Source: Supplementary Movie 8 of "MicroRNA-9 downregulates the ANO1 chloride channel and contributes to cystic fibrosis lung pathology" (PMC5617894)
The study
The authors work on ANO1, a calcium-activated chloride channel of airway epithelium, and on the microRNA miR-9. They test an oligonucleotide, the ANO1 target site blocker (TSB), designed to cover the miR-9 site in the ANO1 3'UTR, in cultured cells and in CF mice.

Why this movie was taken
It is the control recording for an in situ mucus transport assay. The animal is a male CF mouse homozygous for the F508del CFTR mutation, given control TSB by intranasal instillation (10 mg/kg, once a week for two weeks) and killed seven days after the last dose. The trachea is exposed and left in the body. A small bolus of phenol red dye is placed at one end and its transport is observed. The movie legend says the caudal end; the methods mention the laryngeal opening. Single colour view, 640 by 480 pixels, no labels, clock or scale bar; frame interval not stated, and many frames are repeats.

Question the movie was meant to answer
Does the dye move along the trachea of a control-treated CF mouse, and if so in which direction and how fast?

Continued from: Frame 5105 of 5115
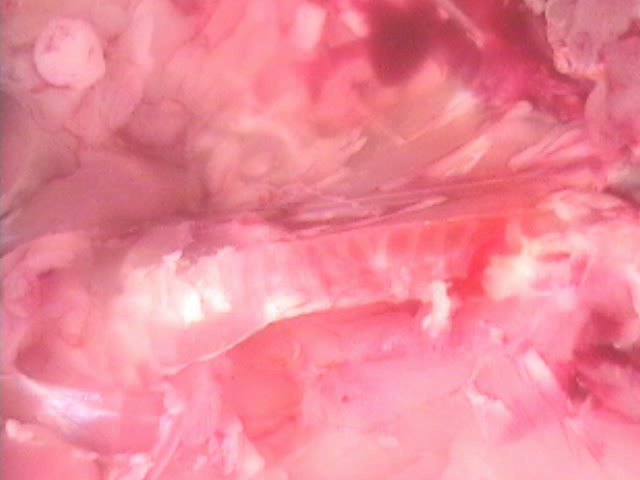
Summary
Airway epithelium clears its surface by beating cilia beneath mucus hydrated partly through chloride secretion. In this mouse, F508del disables most CFTR, and miR-9 should still restrain ANO1; none of these components is visible. The trachea shows no breathing or visible dye transport before loading (frames 1–122). Between about frames 144 and 166, leaked dye at its narrower end shifts as the tip lifts and lowers the opening. The main bolus is ejected by frame 188, the tube is clear of the opening by 199, and the first two ring gaps ahead of the dense pool are tinted during the ejection itself. That pattern is unchanged from 210 to about 300.

The tint then creeps toward the broader end, reaching the third and fourth gaps by 870 and the fifth by 1508. From 1508 to 2146 it mainly spreads across the airway; afterwards it is nearly static to 5105 and the broader end stays pale. Outside the lumen, dye drifts, curls (about frame 290) and dilutes, so the preparation lies under fluid. Frame numbers cannot be converted to real time.

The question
The dye moves, slowly. After the ejection its leading edge advances about three ring spacings, a little more than one airway width, toward the broader end: none by 300, about half of it by 870, most by 1508, very little after 2146. Most dye stays at the opening. If loading was caudal, as the legend says, the direction is toward the larynx; in the companion ANO1 TSB recording, dye loaded at a similar opening tints successive gaps, then collects in a window cut farther along and keeps accumulating to the end. Here it stops short.

No true speed can be measured without a scale or frame interval. Poor clearance fits, but diffusion, dye lost outside the lumen and cilia stopped after death remain possible. Excised, submerged mouse tracheae do move particles cranially (PMC2654158), so death and immersion alone need not stop transport. One control animal, prepared without the window, cannot show what ANO1 or TSB does.

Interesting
1. The first tint arrives with the ejection, pauses, then advances (188, 300, 870). This separates pressure from a later process. The timing is fairly certain; whether the later creep is weak ciliary carriage or diffusion is not. Its advance is roughly steady at about 435–1200, then slows sharply. Timed imaging of beads and ciliary beating, with a cilia-arrested trachea for comparison, would separate these.

2. Dye outside fades and is moved about while the tint between rings holds (2146–2784, 3829–4467). That favours dye sheltered in the lumen over dye on the outer wall. Confidence is moderate; fluorescent dye and cross-sections would settle it.

3. The preparation is under fluid, which can enter the cut end. Low secretion may then limit liquid depth less than in a living airway, so a stall, if it reflects CF, may point more to adherent mucus or ciliary drive. This is a guess. In mice lacking ANO1 in ciliated cells, basal particle transport in isolated tracheae was not reduced (PMC5622110), another reason not to read the stall as low ANO1. Repeating the assay in air and under fluid, with mucus labelled, would test it.

